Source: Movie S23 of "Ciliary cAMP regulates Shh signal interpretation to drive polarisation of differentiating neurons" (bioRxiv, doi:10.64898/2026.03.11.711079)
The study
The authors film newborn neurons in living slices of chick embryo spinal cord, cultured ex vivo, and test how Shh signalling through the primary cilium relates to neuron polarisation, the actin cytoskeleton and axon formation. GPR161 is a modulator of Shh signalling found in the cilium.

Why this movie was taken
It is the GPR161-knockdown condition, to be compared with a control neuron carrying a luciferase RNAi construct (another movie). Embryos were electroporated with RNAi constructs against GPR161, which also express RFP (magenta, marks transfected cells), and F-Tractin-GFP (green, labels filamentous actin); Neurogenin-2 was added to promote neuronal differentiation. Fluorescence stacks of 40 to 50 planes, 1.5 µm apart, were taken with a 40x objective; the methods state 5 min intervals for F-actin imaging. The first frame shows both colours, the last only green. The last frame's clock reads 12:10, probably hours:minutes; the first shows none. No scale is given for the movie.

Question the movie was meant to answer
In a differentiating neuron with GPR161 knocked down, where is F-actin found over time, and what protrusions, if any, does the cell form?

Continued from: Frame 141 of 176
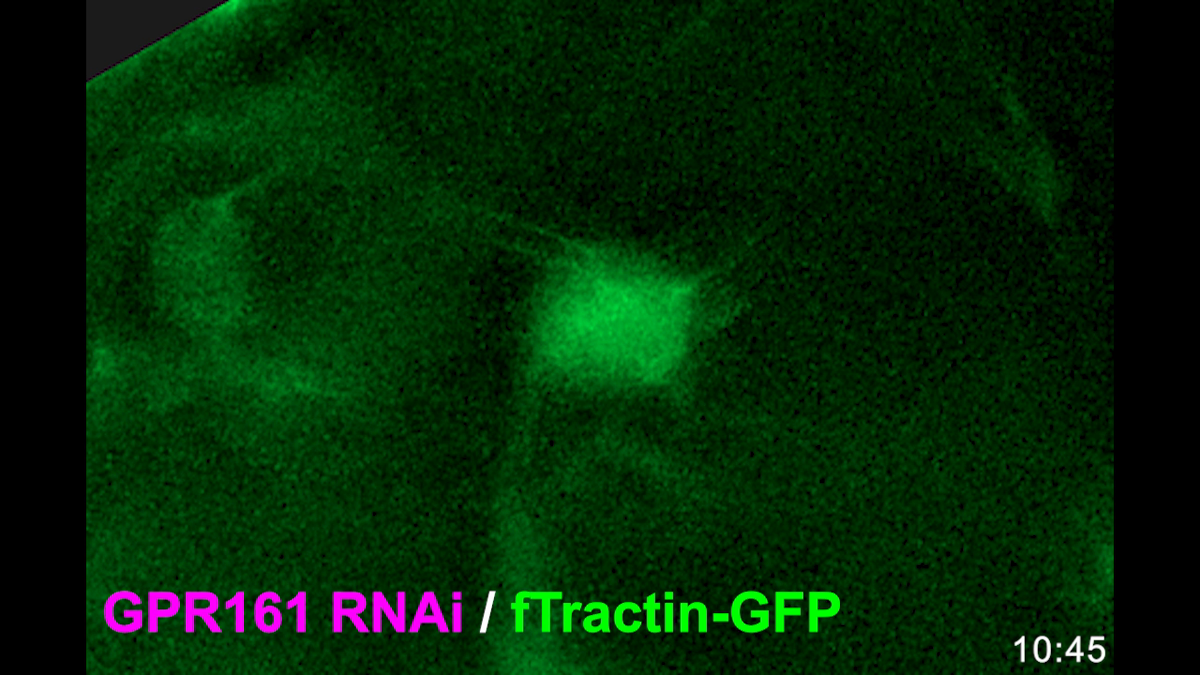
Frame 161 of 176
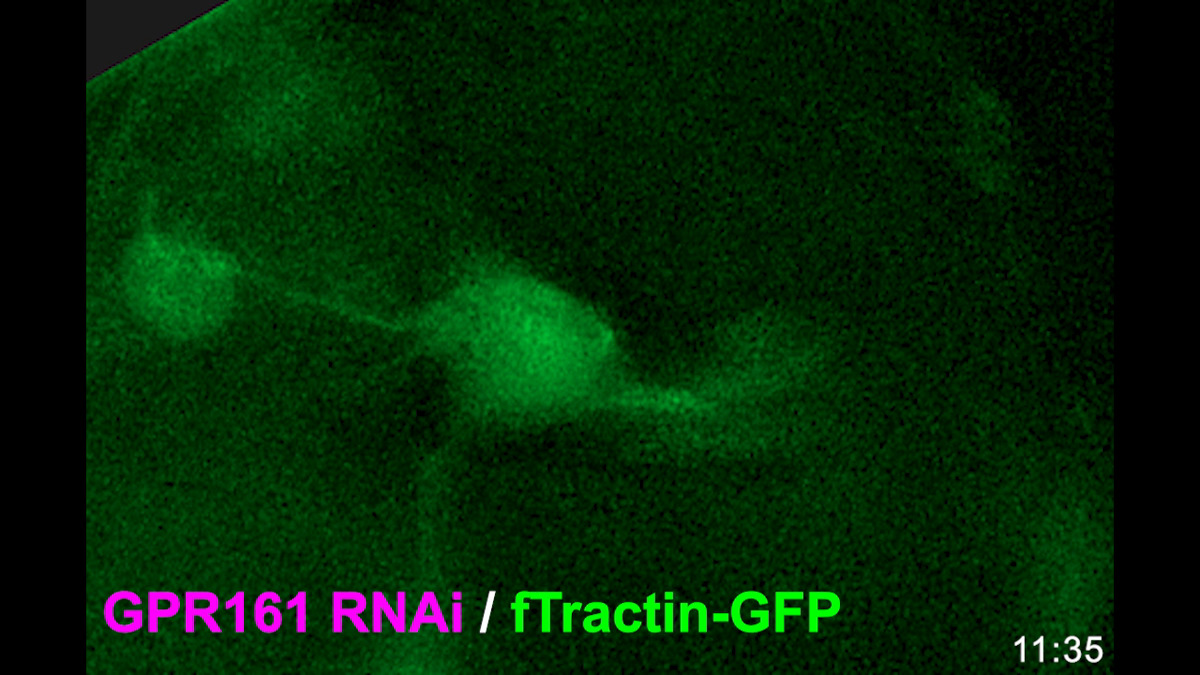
The neuron builds, nearly loses and rebuilds a process on the side where its earlier front collapsed. At 10:50 F-actin forms foci at several soma corners. By 11:00 the strongest focus lies at this pole, at the base of a fine process, and it intensifies to 11:10. At 11:15 the focus has given way to a thick, curved neck with a splayed tip, and the process is long and straight by 11:20. It grows against the tissue drift, so this is real extension. Local nucleation probably seeded it, followed by spread of F-actin or cytoplasm into the shaft.

The extension is not steady. The shaft is thinner by 11:25, and at 11:30 only short, splayed spikes remain, with more than half the length gone. By 11:35 the process is out again to about its former reach, now ending in a broad, lobed, growth cone-like fan. Retraction and rapid regrowth would explain this, though the shaft may have swung out of the imaged depth at 11:30.

At 11:30 the soma also draws out a tapering process on the opposite side, pointing to a rounded neighbour; by 11:35 a fine strand spans much of that gap, so it probably belongs at least partly to this cell. The older flank process is dim but continuous from the soma to the field edge, and it moves with the soma, supporting attachment. Its distal end is out of view, so neither process can yet be ranked as the axon.

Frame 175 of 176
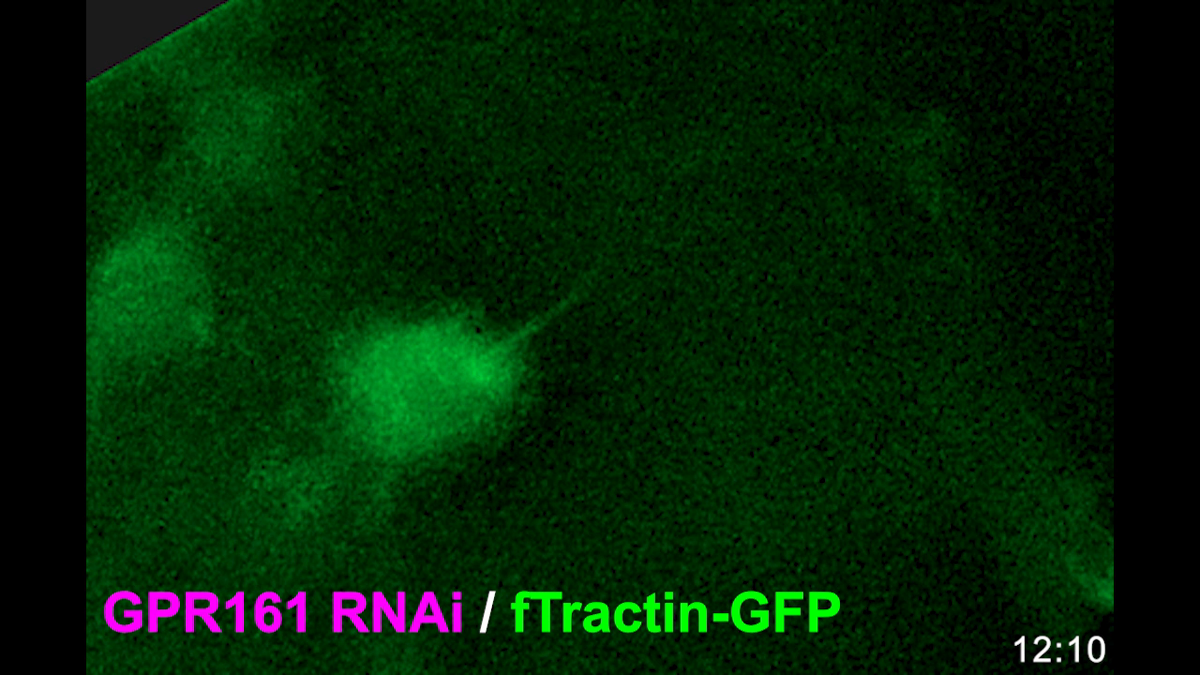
The neuron collapses its newest process again and ends the movie with no established axon in view. By 11:40 the growth cone-like fan and shaft are gone, leaving short corner spikes, and the soma bristles with stubby protrusions on other sides. Such rapid loss suggests retraction or actin disassembly, though defocus could contribute. The strand towards the rounded neighbour also vanishes.

F-actin then concentrates at the opposite pole: a bright focus at 11:45 sits at the soma edge at 11:50, and at 11:55 lies farther out in a dim, blunt bulge. By 12:00 that bulge is a diffuse patch set apart from the soma, so it is either a detaching or collapsing protrusion or a structure beside the cell, and it dims afterwards. At 12:00 a long, straight filopodium already projects from the other side, before a clear focus brightens at its base by 12:05; both persist at 12:10. Local actin assembly probably switches between poles, without lasting stabilisation, and here the filopodium did not wait for a visible focus.

The flank process can still be followed faintly towards the field edge at 11:45 to 11:55, but by 12:05 only a short taper remains at the soma. Some signal persists at the edge, so its distal part may have thinned, left focus or separated, and its axon candidacy is weakened rather than excluded. The soma compacts and shifts farther than tissue drift. Whether this instability reflects GPR161 loss requires the control.

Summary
A newborn neuron explores with actin-driven protrusions, and in other neurons microtubule entry helps stabilise one as the axon. This GPR161-knockdown neuron polarises repeatedly without visibly stabilising one process to the end. It starts with F-actin in the soma corner and the branched process beside it, which becomes dominant by 6:20. A growth cone-like end forms on a thin shaft by 7:05, while the soma moves forward, retreats, then moves forward again from 7:35 to 7:55, drawing out a trailing process. The leading end turns by 8:25, and by 8:55 both poles bear F-actin-rich ends. The former rear extends to 9:15, but by 9:30 a flank outgrowth is the most F-actin-rich process, and both older processes are lost from view by 9:55. A rebuilt front collapses by 10:35. The flank process reaches the field edge at about 10:40 and can be traced there until about 11:55. Another process grows from 11:15, shortens sharply at 11:30, re-extends at 11:35 and is gone by 11:40. At 12:10 the soma is compact, with one filopodium and a faint taper where the flank process was.

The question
The movie answers this partly. F-actin concentrates in process tips, process bases and transient somal foci, switching between poles and flank. The cell forms filopodia, lamella-like sheets and several processes with growth cone-like ends, some lasting an hour or more, but none becomes an established axon in view. Frames 1, 55 (7:10), 85 (8:25), 111 (9:30), 139 (10:40), 161 (11:35) and 175 (12:10) show this sequence. The flank process is the main doubt, because its tip left the field. Defocus could hide thin processes, and no axon or microtubule marker confirms identity. In the luciferase control movie (S22), by contrast, one long process with a branched F-actin-rich end is kept from the start to 9:20, while a second soma process is lost between 3:50 and 4:35. That neuron already had its long process when filming began, so stages may differ. A GPR161-knockdown neuron with a membrane marker (S3) also forks and loses processes. The comparison fits a stabilising role for GPR161, but these are single cells and the movies do not measure knockdown.

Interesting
1. Somal F-actin foci preceded the flank process (9:10 to 9:20), the short-lived rebuilt front (10:05 to 10:25) and the late process (11:00 to 11:15). The focus at 11:45 led only to a blunt bulge, and the last filopodium appeared before its base focus. Foci may mark nucleation sites that need further stabilisation. Moderately sure. Test: image F-actin with EB3 and a centrosome or cilium marker, and activate Rac locally.

2. Soma and tip often moved out of step: the soma retreated at 7:10, the tip advanced by 7:30, and the soma then moved forward by 7:55 with the rear still anchored. This could couple translocation with axon formation. In mouse postnatal neuroblasts GPR161 knockdown impairs nuclear movement (PMC12309678), so soma movement here would be worth comparing with controls. Fairly sure of the movement, unsure of its cause. Test: label nucleus and myosin, inhibit myosin II, or cut the rear attachment with a laser.

3. F-actin signal in the flank outgrowth rose from almost nothing at 9:10 to exceed either older process by 9:30, while the long process fell to roughly a quarter of its 9:10 signal by 9:40. The soma dimmed too, and the foot-ended process was weak throughout. This suggests competition for a limited resource, but parallel decline, defocus or light damage could also explain it. Tentative. Test: ablate one process and measure F-actin in the others, with lower-light controls.

